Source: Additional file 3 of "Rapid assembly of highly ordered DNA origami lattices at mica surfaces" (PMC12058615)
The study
The authors put DNA origami triangles (Rothemund triangles folded from an M13mp18 scaffold and staple strands) on mica in liquid and use high-speed atomic force microscopy (HS-AFM) to test how triangle concentration affects their adsorption and arrangement. No cells are involved.

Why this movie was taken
It is one of a series at different concentrations; the printed label gives 6 nM. Triangles in 1 × TAE with 10 mM CaCl2 and 75 mM NaCl were injected by hand into a buffer-filled liquid cell, and imaging began about 10 s later (printed 0 sec). Single panel, 1 × 1 µm field, no fluorescent marker; the colour is the AFM signal, presumably height with brighter being higher (no colour scale given). Recorded at 1 frame per second for about the first 10 min (200 × 200 pixels), then 0.5 frames per second (400 × 400 pixels), so sharpness may change. Printed clock 0 to 1052 s; scale bar 200 nm.

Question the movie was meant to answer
How do the number, coverage and arrangement of triangles on the surface change, if at all, over time at this concentration?

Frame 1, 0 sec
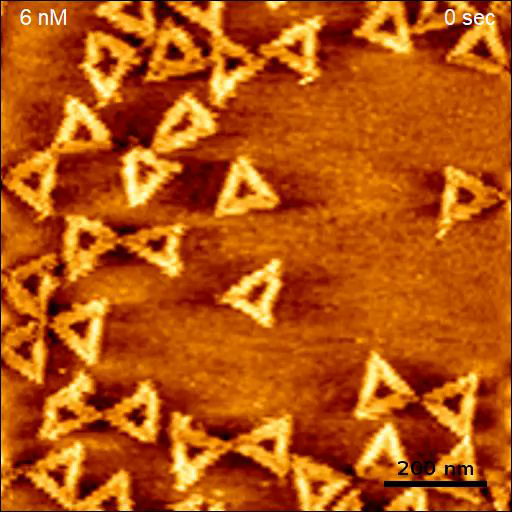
Each particle is a Rothemund triangle, an M13 scaffold strand folded by staples into three DNA trapezoids around an open centre, and here the sides measure roughly 120 nm with the central hole resolved. DNA and mica are both negatively charged, so adsorption needs cations. From other work, Ca²⁺ bridges phosphates to the mica, while Na⁺ competes for surface sites and weakens that hold, which can let origami slide, rotate or detach. The experiment asks how a 6 nM supply balances arrival against this mobility, and whether the triangles stay scattered, crowd or order.

Adsorption is already well under way about 10 s after injection: some thirty triangles, counting those cut by the edges, lie flat as single open frames. Most have crisp outlines, so they are held firmly enough not to move much during the roughly one-second scan. Coverage is partial and uneven, with triangles gathered along the top, left and bottom of the field and a large bare area of mica in the centre and right. Orientations vary, yet several neighbours meet vertex to vertex as bow-ties. These contacts may reflect attraction between corners, perhaps base stacking, or chance landing; one frame cannot say. The darker mica around them is probably a line-levelling effect, not real depressions.

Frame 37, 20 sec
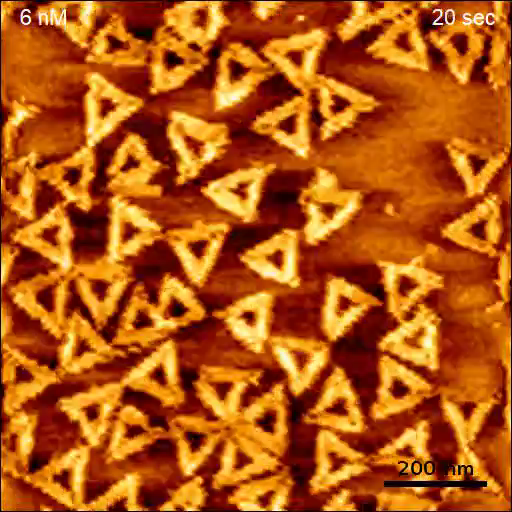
Triangles keep landing faster than they leave, so the count in the field roughly doubles in 20 s, from about thirty to nearly sixty, including those cut by the edges. Net arrival fills the centre and lower right, while bare mica remains mainly at the upper right. Most newcomers probably come from solution, though some could slide in from outside the field.

The adsorbed triangles are also mobile, so my earlier reading that they are held firmly was too strong: neighbours shift and rotate by different amounts within seconds, which argues against simple stage drift. Some outlines are squashed or smeared, probably because those triangles moved during a scan. Na⁺ weakening the Ca²⁺ bridges would explain this, though the tip may help push them.

Corner contacts form, break and change partners. Several triangles now meet around a shared point in the lower centre, while an earlier cluster near the top has rearranged. This suggests weak, reversible corner attraction, but crowding could also bring corners together; there is no long-range order yet.

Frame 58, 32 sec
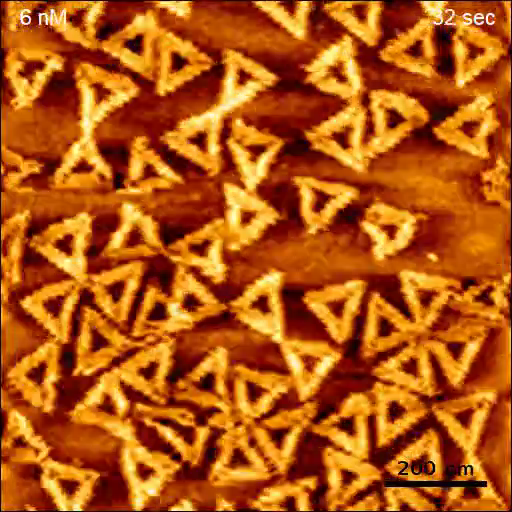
Net arrival has slowed sharply: the field still holds roughly sixty triangles, so little of this interval's change is new adsorption. Sites may be filling, the solution near the mica may be depleted, or departures may now balance landings. Most of the change is rearrangement in the adsorbed layer.

Mobility depends on neighbours. Isolated triangles in the upper centre shift and turn from one sampled moment to the next, whereas the packed group on the left largely keeps its place around a shared point, probably caged by crowding and held by corner contacts. Above the centre, one bow-tie pair persists while a third triangle beside it moves off and a triangle, probably the same one, later returns.

New contacts also form: a hub of four or five triangles assembles at the right and lasts several seconds, while the lower-centre hub breaks up and a similar one re-forms. This favours weak, reversible corner attraction. Adjoining sides often lie parallel across a narrow gap, as charge repulsion might produce, but order remains local and bare mica persists.

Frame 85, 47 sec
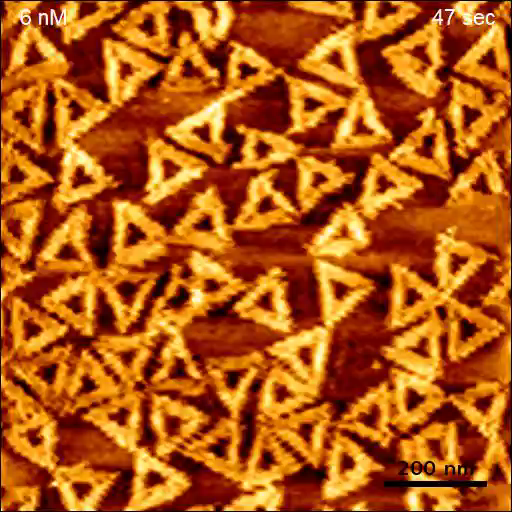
Net adsorption continues slowly: the field rises from about sixty to nearly seventy triangles, including those cut by the edges, so the 32 s layer was not yet full. Most of the gain is in the sparse upper half, probably because bare mica there offers landing sites while the packed lower half has few gaps. Sliding from neighbouring areas could contribute.

Loose triangles above the centre move enough during a scan to be recorded as streaked or folded shapes, then as open frames again. This supports lateral mobility rather than lasting damage.

Corner contacts can outlast this motion. Two bow-ties in the upper half recur throughout these 15 s, and the right-hand hub survives while its centre shifts by tens of nanometres, with some stage drift possible. That makes pure chance contact less likely, though stacking remains a guess. At lower left, triangles pack around another shared point with sides nearly parallel, but order stays local.

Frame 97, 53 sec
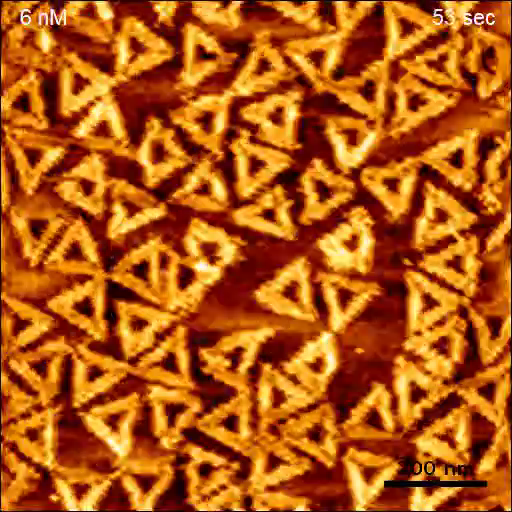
The layer is still filling slowly, from nearly seventy to just over seventy triangles, a gain close to the counting error. The extra triangles are again mostly in the upper half, where the wide bare patches shrink. Free area is being split into gaps, many too small for a whole triangle, which probably makes further landings rarer.

Triangles still exchange partners. The right-hand hub dissolves within these 6 s, and its area is now occupied by triangles stacked closely with sides nearly parallel, so that contact was reversible. By contrast, the bow-tie just right of the centre keeps its corner contact throughout. A loose neighbour turns and shifts beside it, then brings a corner to the same junction, suggesting that hubs can grow by capture of mobile triangles. A four-cornered junction also recurs at the left.

Above the centre, one triangle overlaps a neighbour's outline, then appears compact and partly filled, probably from motion during the scan, though real overlap is possible. Order remains local.

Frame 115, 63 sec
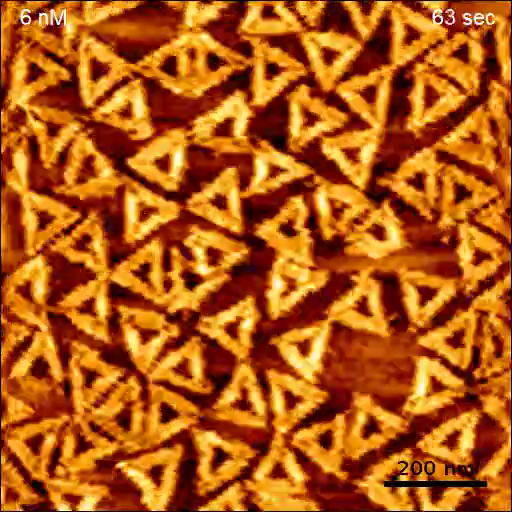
The layer is now mainly rearranging: the field still holds just over seventy triangles, a difference within counting error. A bare patch about one triangle wide persists right of the lower centre, so too-small gaps cannot be the whole reason landing has slowed. Depleted supply, departures or jostling by mobile neighbours probably contribute.

Hubs assemble and fall apart within seconds. Four triangles above and right of the centre bring corners together by 57–58 s, but the lower one turns away by 60 s; two of them then press side to side, blurring their shared border. The bow-tie right of the centre also separates by about 62 s, so its persistence was only temporary. A corner pair just above the new hub and the junction at the left largely survive, suggesting that neighbours can prolong weak contacts.

Near the top, two triangles stay edge to edge as a rhombus for about 5 s, so corners are not the only contacts. Crowding or Ca²⁺ bridging might offset repulsion there. Order remains local.

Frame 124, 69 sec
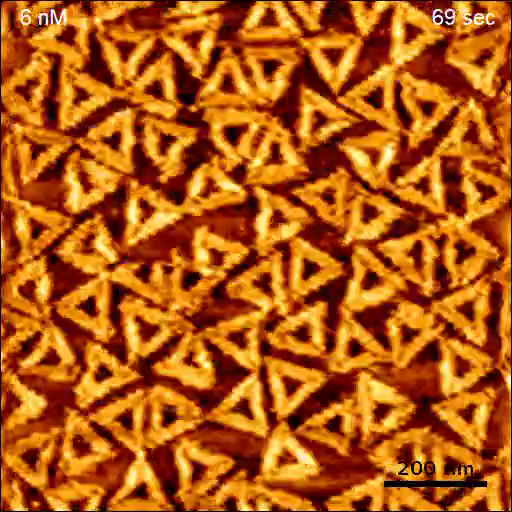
The layer absorbs most of its last large hole in the lower right without a big jump in number: the field now holds roughly seventy-five triangles, only a few more than at 63 s and near the counting error. The patch is still bare at 65 s, but by 67 s two triangles lie across it with sides facing, and by 69 s the group has rearranged into three separate frames. That mica was therefore always able to accept triangles. Inward sliding by neighbours, a fresh landing or both could have filled it, since identities are lost in a few seconds of motion. A smaller bare strip remains beside it, so mobility seems to redistribute free area as well as consume it.

The edge-to-edge rhombus near the top breaks up, while similar side-facing pairs appear elsewhere, so this arrangement is reversible too. The left junction persists, and a four-corner hub re-forms at lower centre after its members shift. Favourable contacts recur, but order remains local.

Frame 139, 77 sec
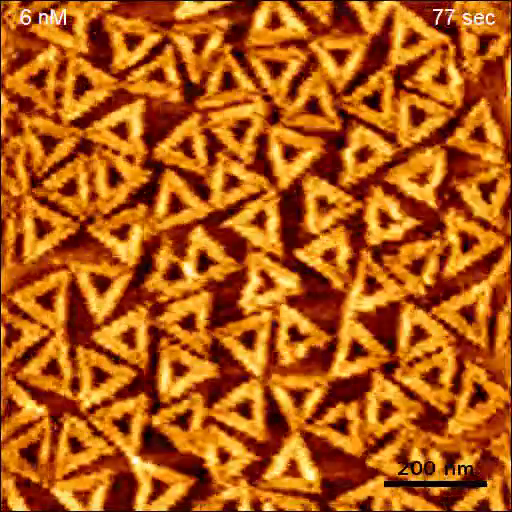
The layer loosens, then packs again around the middle, with little net adsorption: the field holds roughly seventy-five to eighty triangles, within counting error of 69 s. Most rearrangement comes in the first few seconds, when triangles around the centre are smeared or partly filled and their neighbours turn. From 74 s the same area changes less: frames line up with sides facing across narrow channels, and the bare patch left of centre has shrunk. Crowding probably cages them, though stretches this short could be chance.

Left of centre, two triangles sit against each other throughout, with a small bright, presumably high, spot where their edges meet. A similar spot has marked this part of the layer since about 24 s, fading only around 63 to 67 s and shifting by up to about 100 nm as the triangles rearrange. Brief scan motion is therefore an unlikely cause; one DNA edge probably rides over the other, hindering separation, although continuity of the same pair through all the motion is not certain.

Contacts still turn over. The lower-centre group shifts and re-forms, and four triangles gather at a shared point in the left half, while another left-side junction has opened. Order remains local.

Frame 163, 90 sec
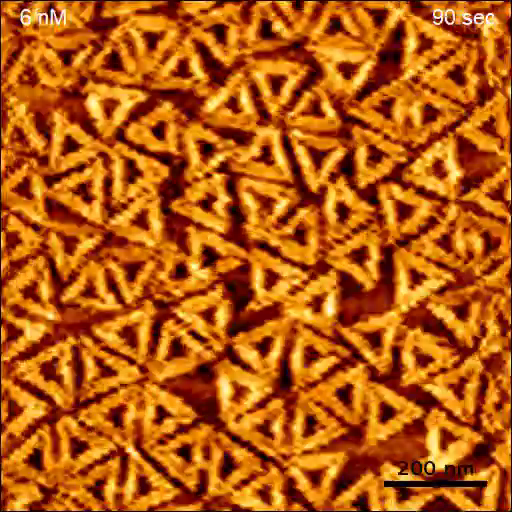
The layer keeps filling and is beginning to pack more regularly: the field now holds roughly 85 triangles, against 75 to 80 at 77 s, a modest gain just beyond counting error. Above and around the centre, the triangles still turn and exchange places until about 85 s. By 89–90 s, more frames fit into this area, with sides facing across narrow channels. Fresh landing probably adds some, while rearrangement gathers scattered gaps into usable space. A few bare patches remain, notably right of centre.

A corner hub above the centre recurs through most of these 13 s and now joins about five triangles. Its members shift and may be replaced, so neighbours probably favour the junction without locking it. Such hubs resemble parts of a six-around-a-point packing, but their orientations differ and order remains local.

The area left of centre keeps its high contact spot as neighbours rearrange, more than a minute after it first showed at about 24 s. That strengthens the case for an overlapping or entangled edge.

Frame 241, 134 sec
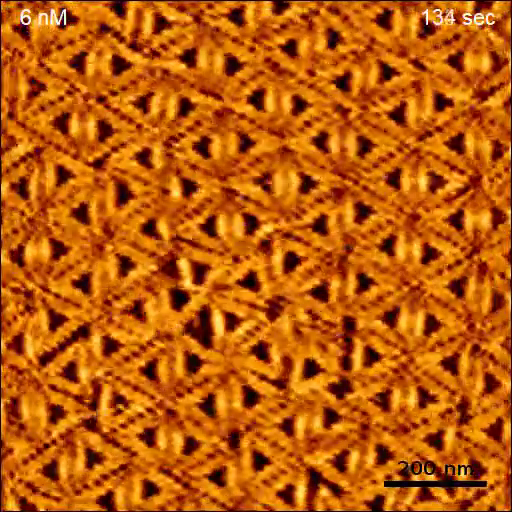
The triangles anneal from a crowded, locally arranged layer into a close-packed lattice across most of the field. They now alternate between two opposite orientations, with sides facing across narrow channels and corners meeting about six to a point.

At 97 to 105 s large gaps and scan-smeared, mobile triangles remain. By 112 to 119 s regular rows have spread through the upper and right parts, and the lower centre follows by 134 s. The lattice repeat of about 140 nm corresponds to roughly 120 triangles in the field, well above the 85 or so at 90 s, so landing continued: sliding probably merged scattered gaps into triangle-sized sites, and each new arrival tightened the packing. Loose Ca²⁺ bridging, with Na⁺ competing, would allow this self-correction; the tip may help.

Crowding alone could produce these junctions, so they no longer argue strongly for corner attraction. In other work, triangles without blunt ends form the same hexagonal lattice on mica, simply by covering the exposed surface (PMC9853508). The larger remaining defects lie left of and below the centre. The high contact spot there is still visible at about 127 s, and misfits persist around it, suggesting that it delayed local ordering.

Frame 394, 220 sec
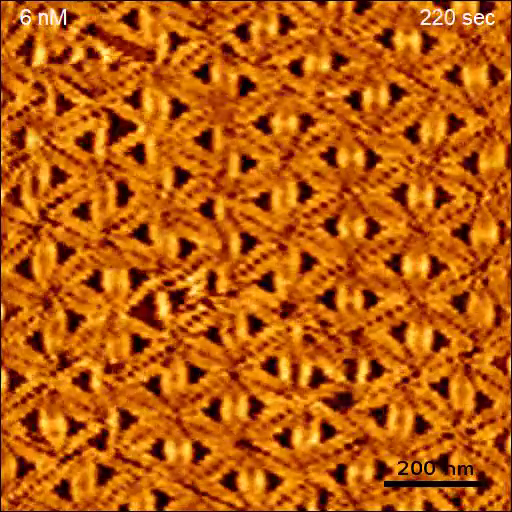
The close-packed lattice holds and its long-range register improves until about 220 s, but its defects stay active. Adsorption looks near saturation, with no obvious rise in number. On the right, the rows keep their neighbours from 134 to 220 s and shift only slightly together, as stage drift would produce, so mutual caging probably makes each triangle far less mobile than it was when sparse.

The misfit left of centre narrows to a slit by 149 to 163 s, then is a streaky, high patch from about 185 s, probably a loose or overlapping triangle that cannot find a full site. An opening appears in ordered lattice at upper left by 176 s, narrows around 190 to 200 s and is clear again from about 205 s. Another site near the centre empties at about 202 s and is occupied again by 220 s, so a vacancy can be filled within about 20 s. Triangles at the top left are streaky at 220 s, probably loose.

The left part already carries strain: more than half of its facing pairs sit over 20 nm out of register at 134 s, and about three-quarters by 205 to 215 s, against roughly a third on the right. This resembles a slip fault building up, perhaps relieving local crowding, with tip forces possibly contributing.

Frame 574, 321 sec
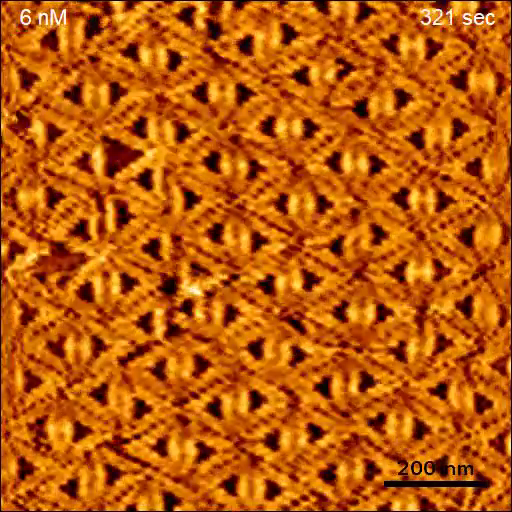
The close-packed lattice now behaves as a dynamic equilibrium: most triangles keep their neighbours while a few sites empty and refill. The upper-left opening holds a regular triangle by about 230 s, probably one from solution or a loose neighbour. A site right of and above the centre opens at about 304 s and is filled by 312 s. What looks like the former upper-left site empties again between 316 and 321 s. A further opening appears at the left edge, where one triangle already looked raised and streaky at 304 s. Weak Ca²⁺ bridging would permit such detachment, with tip forces perhaps helping; a triangle too mobile to image is also possible.

The slip on the left relaxes gradually. The share of facing pairs there more than 20 nm out of register falls from about three-quarters just before this interval to about a third by 321 s, while the right stays near register. Crowded rows can therefore slide back, although some offset pairs remain and may hold strain.

The misfit left of centre changes shape, gaping at 247 to 264 s and showing slits around 270 s, yet keeps a high spot. It probably contains overlapping DNA that its neighbours have not yet expelled.

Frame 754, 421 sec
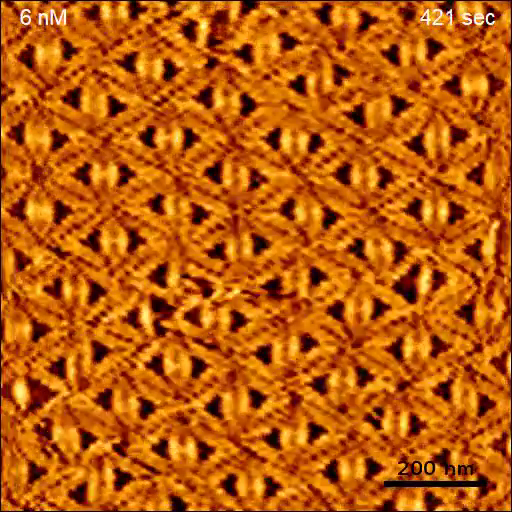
The lattice stays full by turnover: single sites empty and refill while the surrounding rows keep their order. The left-edge opening is occupied by 329 s, when a new vacancy is present at lower right, itself filled by 346 s. The upper-left site stays open for about 50 s and is occupied by 379 s. Another opens near the top at about 400 to 409 s and is filled by 413 s, when partial or whole openings are present at right and lower left. Because interior sites refill without leaving a matching hole nearby, triangles probably exchange with solution, although some may be present but too mobile to image.

Once the upper-left site fills, the adjacent offset pair comes closer to register, roughly halving its slip, so the vacancy may have helped maintain the local strain.

The misfit keeps its high spot to about 420 s; at 421 s mainly thin raised streaks beside dark slits remain. Its DNA may be loosening, but one sampled moment cannot show departure.

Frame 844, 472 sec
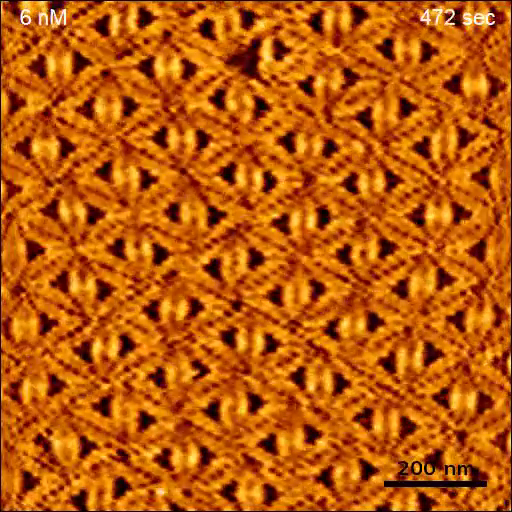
The lattice finally anneals its oldest defect, mostly within about 10 s, and appears to do so by losing material. At 430 s the misfit left of centre still has slits and a high spot; at 438 to 440 s its triangles are smeared and squeezed. At 442 s an open patch of mica, about one triangle in size, lies in its middle; by 444 s the patch has closed, and by 447 s most triangles there stand in regular facing pairs. This order of events suggests that a badly fitting triangle, or overlapping DNA, left the surface and neighbours or a newcomer took proper sites. Detachment into solution is likeliest, although the departure falls between scans. In other work, damaged triangles with less contact to the mica are likewise replaced by intact ones (PMC9853508).

Some strain outlasts the repair: nearby facing pairs remain offset at 455 to 463 s, then come closer to register by 472 s.

Turnover continues elsewhere. The openings at right and lower left have filled, but near the top a recurrently disturbed site becomes streaky by 458 to 463 s and a clear gap beside a distorted triangle by 472 s. Weak adsorption thus seems both to repair the lattice and to create vacancies.

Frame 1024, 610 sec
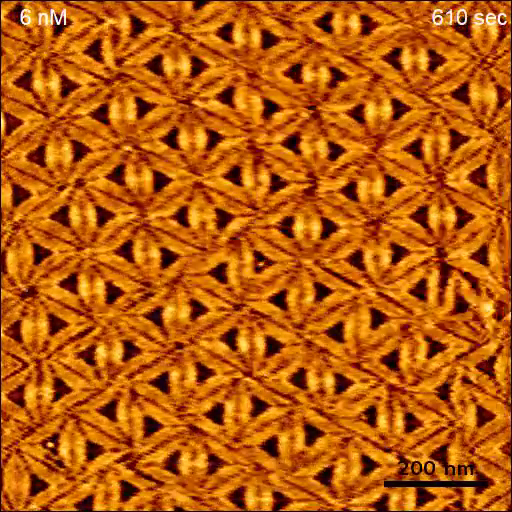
The lattice remains full while single triangles keep exchanging. The disturbed site near the top is regular again by 489 s. A hole at lower centre, present at 497 to 505 s, is filled by 514 s, and one above the centre at 546 to 548 s is filled by 552 s, so isolated vacancies are often repaired within seconds to about 20 s.

Not every occupied site is occupied correctly. Between 572 and 576 s a regular site at upper centre is taken over by a bright, presumably raised, triangle turned out of the lattice orientations with its apex against its neighbours. It recurs in every sampled scan for about 30 s, until 606 s, and by 610 s a regular facing pair stands there. A misoriented triangle can therefore stay trapped for tens of seconds before it turns into register or is replaced; which of these happened is not visible.

Near the centre, one triangle has a narrowed, partly filled pore at every sampled moment from 489 s onward, probably from misfolding or a loose strand. If it is a single individual, it has kept its site for about two minutes, so exchange is patchy rather than uniform.

Some facing pairs remain offset, and new slits with a high spot open at the right edge by 610 s. The sharper frame edges from about 546 s reflect finer sampling.

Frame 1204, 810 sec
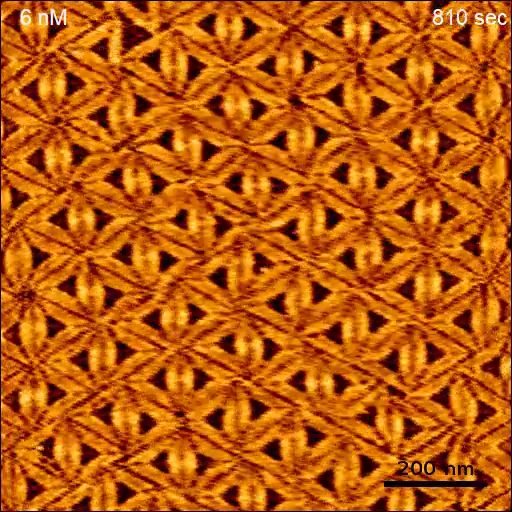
The lattice stays close-packed with no clear net gain, so adsorption appears saturated and what remains is repair, exchange and slow gliding. The right-edge disturbance becomes an open vacancy at 612 to 616 s and closes within a few seconds; another at upper right, seen at 626 s, has closed by 642 s. Above the centre, neighbouring sites are streaky at 760 s, gape towards each other at 770 s, show a raised streak at 778 s and are regular by 784 s. A vacancy below and left of the centre at 790 s is filled by 800 s. These refills probably come from solution or from loose triangles resettling.

Packing does not freeze the layer. Pairs in the upper centre creep by tens of nanometres over the interval, while those at lower left barely move, so uniform stage drift cannot explain it. Rows probably glide past each other, leaving some facing pairs offset, with tip forces perhaps helping.

The triangle with the partly filled pore recurs near the centre, now over about 320 s, strengthening the case for one long-lived individual. Near the upper-left edge a site is disturbed or open in the sampled scans from 784 to 810 s, so defects still arise and some last longer.

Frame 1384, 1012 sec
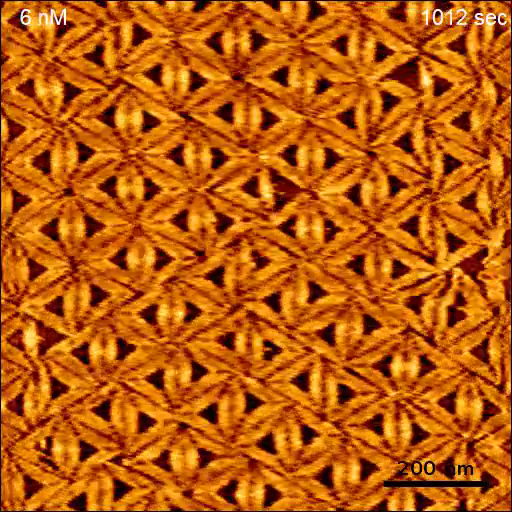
The lattice remains close-packed while its strain moves and single sites turn over. On the right, the share of facing pairs more than 20 nm out of register falls from about 40% near 815 s to under 30% around 910 s, then rises to nearly half by 1000 to 1012 s as triangles slide along their shared sides. A few pairs left of and above the centre regain register, though the left and middle show no steady trend. Slip therefore relaxes and builds up again in the same region, probably because caged rows glide together, with tip forces perhaps contributing.

Most openings are brief. Those at the lower right edge (844 s), above the centre (about 898 to 905 s) and left of centre (912 to 918 s) all refill within about 20 s, while the upper-left area is disturbed at 828 s and again at 952 to 962 s. At 1012 s about four sites are disturbed at once: upper right, open since 1006 s, near the centre and at both side edges. Two lie beside the slipped rows, so strain may loosen triangles, but this cannot yet show a lasting rise in departures.

The triangle with the partly filled pore recurs near the centre, now over about 520 s, supporting uneven exchange.

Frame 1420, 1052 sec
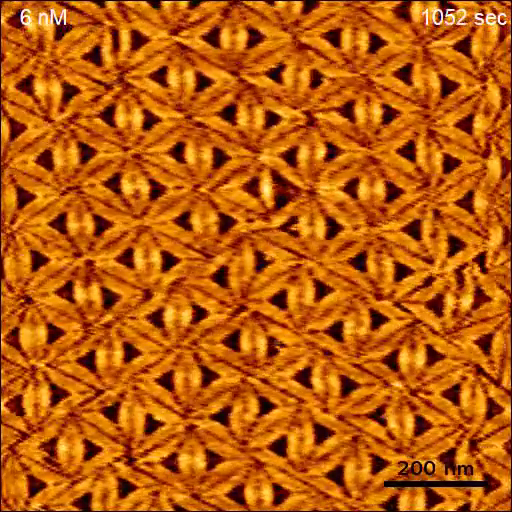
The lattice stays close-packed to the end, with two of the four disturbed sites repaired and no clear net gain. The upper-right vacancy remains open at 1032 s but holds a regular facing pair by 1040 s; the left-edge site fills by 1046 s. Each stays empty for at least 20 s, then fills within one sampled step of 6 to 8 s, so waiting for a triangle to arrive or settle probably limits repair.

The right-edge site gains a triangle-like outline but keeps raised streaks and slits. Near the centre, one member still looks incomplete at 1052 s. With the upper-right gap filled, adjacent pairs return close to register, while those farther right stay offset. This fits vacancies helping to maintain strain, and weakens the idea of a lasting rise in departures.

The triangle with the partly filled pore keeps its place, now for about 560 s. At 6 nM, supply therefore fills the surface, and weak adsorption lets triangles order and maintain the lattice.

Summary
Rothemund triangles adsorb flat on mica, probably through loose Ca²⁺ bridges that Na⁺ weakens, so they stay mobile after landing. About thirty triangles lie in the field at 0 s and nearly sixty at 20 s. Landing then slows, with just over seventy at 53 s and about 85 at 90 s. During this time the triangles slide, turn and exchange corner or side contacts, and order stays local. Between about 105 and 134 s, rearrangement and further landing turn the crowded layer into a close-packed lattice with a repeat of about 140 nm, equivalent to roughly 120 triangles per square micrometre. They alternate between two opposite orientations, with corners meeting about six to a point, and long-range register improves until about 220 s.

The number then changes little, but the lattice remains active. Single sites empty and refill, rows slip and partly regain register, and the oldest misfit heals between 430 and 455 s, just after a triangle-sized patch of mica opens in it at 442 s. At 1052 s the lattice persists with a few local defects. Crowding plus weak adsorption probably lets triangles correct misplacements, although tip forces may contribute.

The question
At 6 nM, number and coverage rise quickly and then level off, while scattered triangles become an ordered, close-packed lattice. The movie answers this clearly for one field: 0 s shows sparse triangles and bare mica, 53 s a crowded layer without long-range order, 134 s a lattice with misfits, and 472 and 1052 s its persistence. Counts are approximate, and triangles moving faster than the scan may be missed.

It only partly explains the cause. In companion movies, the 4 nM field is still sparse at 220 s and without long-range order at 420 s, and the 8 nM field is crowded but disordered at 134 s and ordered by 220 s; both later show the same kind of lattice. Final order is thus shared by these three fields, but its timing does not simply follow concentration, perhaps because of hand injection and single fields. Without other ion conditions or unscanned areas, the movie cannot separate cation balance from tip forces, or landing from sliding in across the field edges.

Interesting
1. Surplus DNA may delay ordering. A high spot where triangles meet appears left of centre at about 24 s and recurs there beyond 120 s, and a misfit persists in that area until it heals at 430 to 455 s. The healing and the brief open patch at 442 s are clear; overlap, a single continuous defect and ejection into solution are moderately likely. Height profiles and faster scanning could test this.

2. Turnover looks uneven. Vacancies refill within seconds to about 50 s, and a misoriented triangle stays for about 30 s (576 to 606 s) before the site becomes regular, yet a triangle with a partly filled pore recurs near the centre for about 560 s. Refilling is clear; exchange with solution and a single long-lived individual are probable. Adding marked triangles, or washing out free ones, would test both.

3. Strain moves through the lattice. Facing pairs slide along sides that run across the apparent scan lines, and some regain register when a nearby vacancy fills. Misregister is greatest on the left until about 220 s, relaxes there by 320 s, and is prominent on the right after about 1000 s. The slip is clear; its cause is uncertain, and the tip may bias both slip and lattice orientation. Rotating the scan, reducing the force and imaging previously unscanned areas would test this.

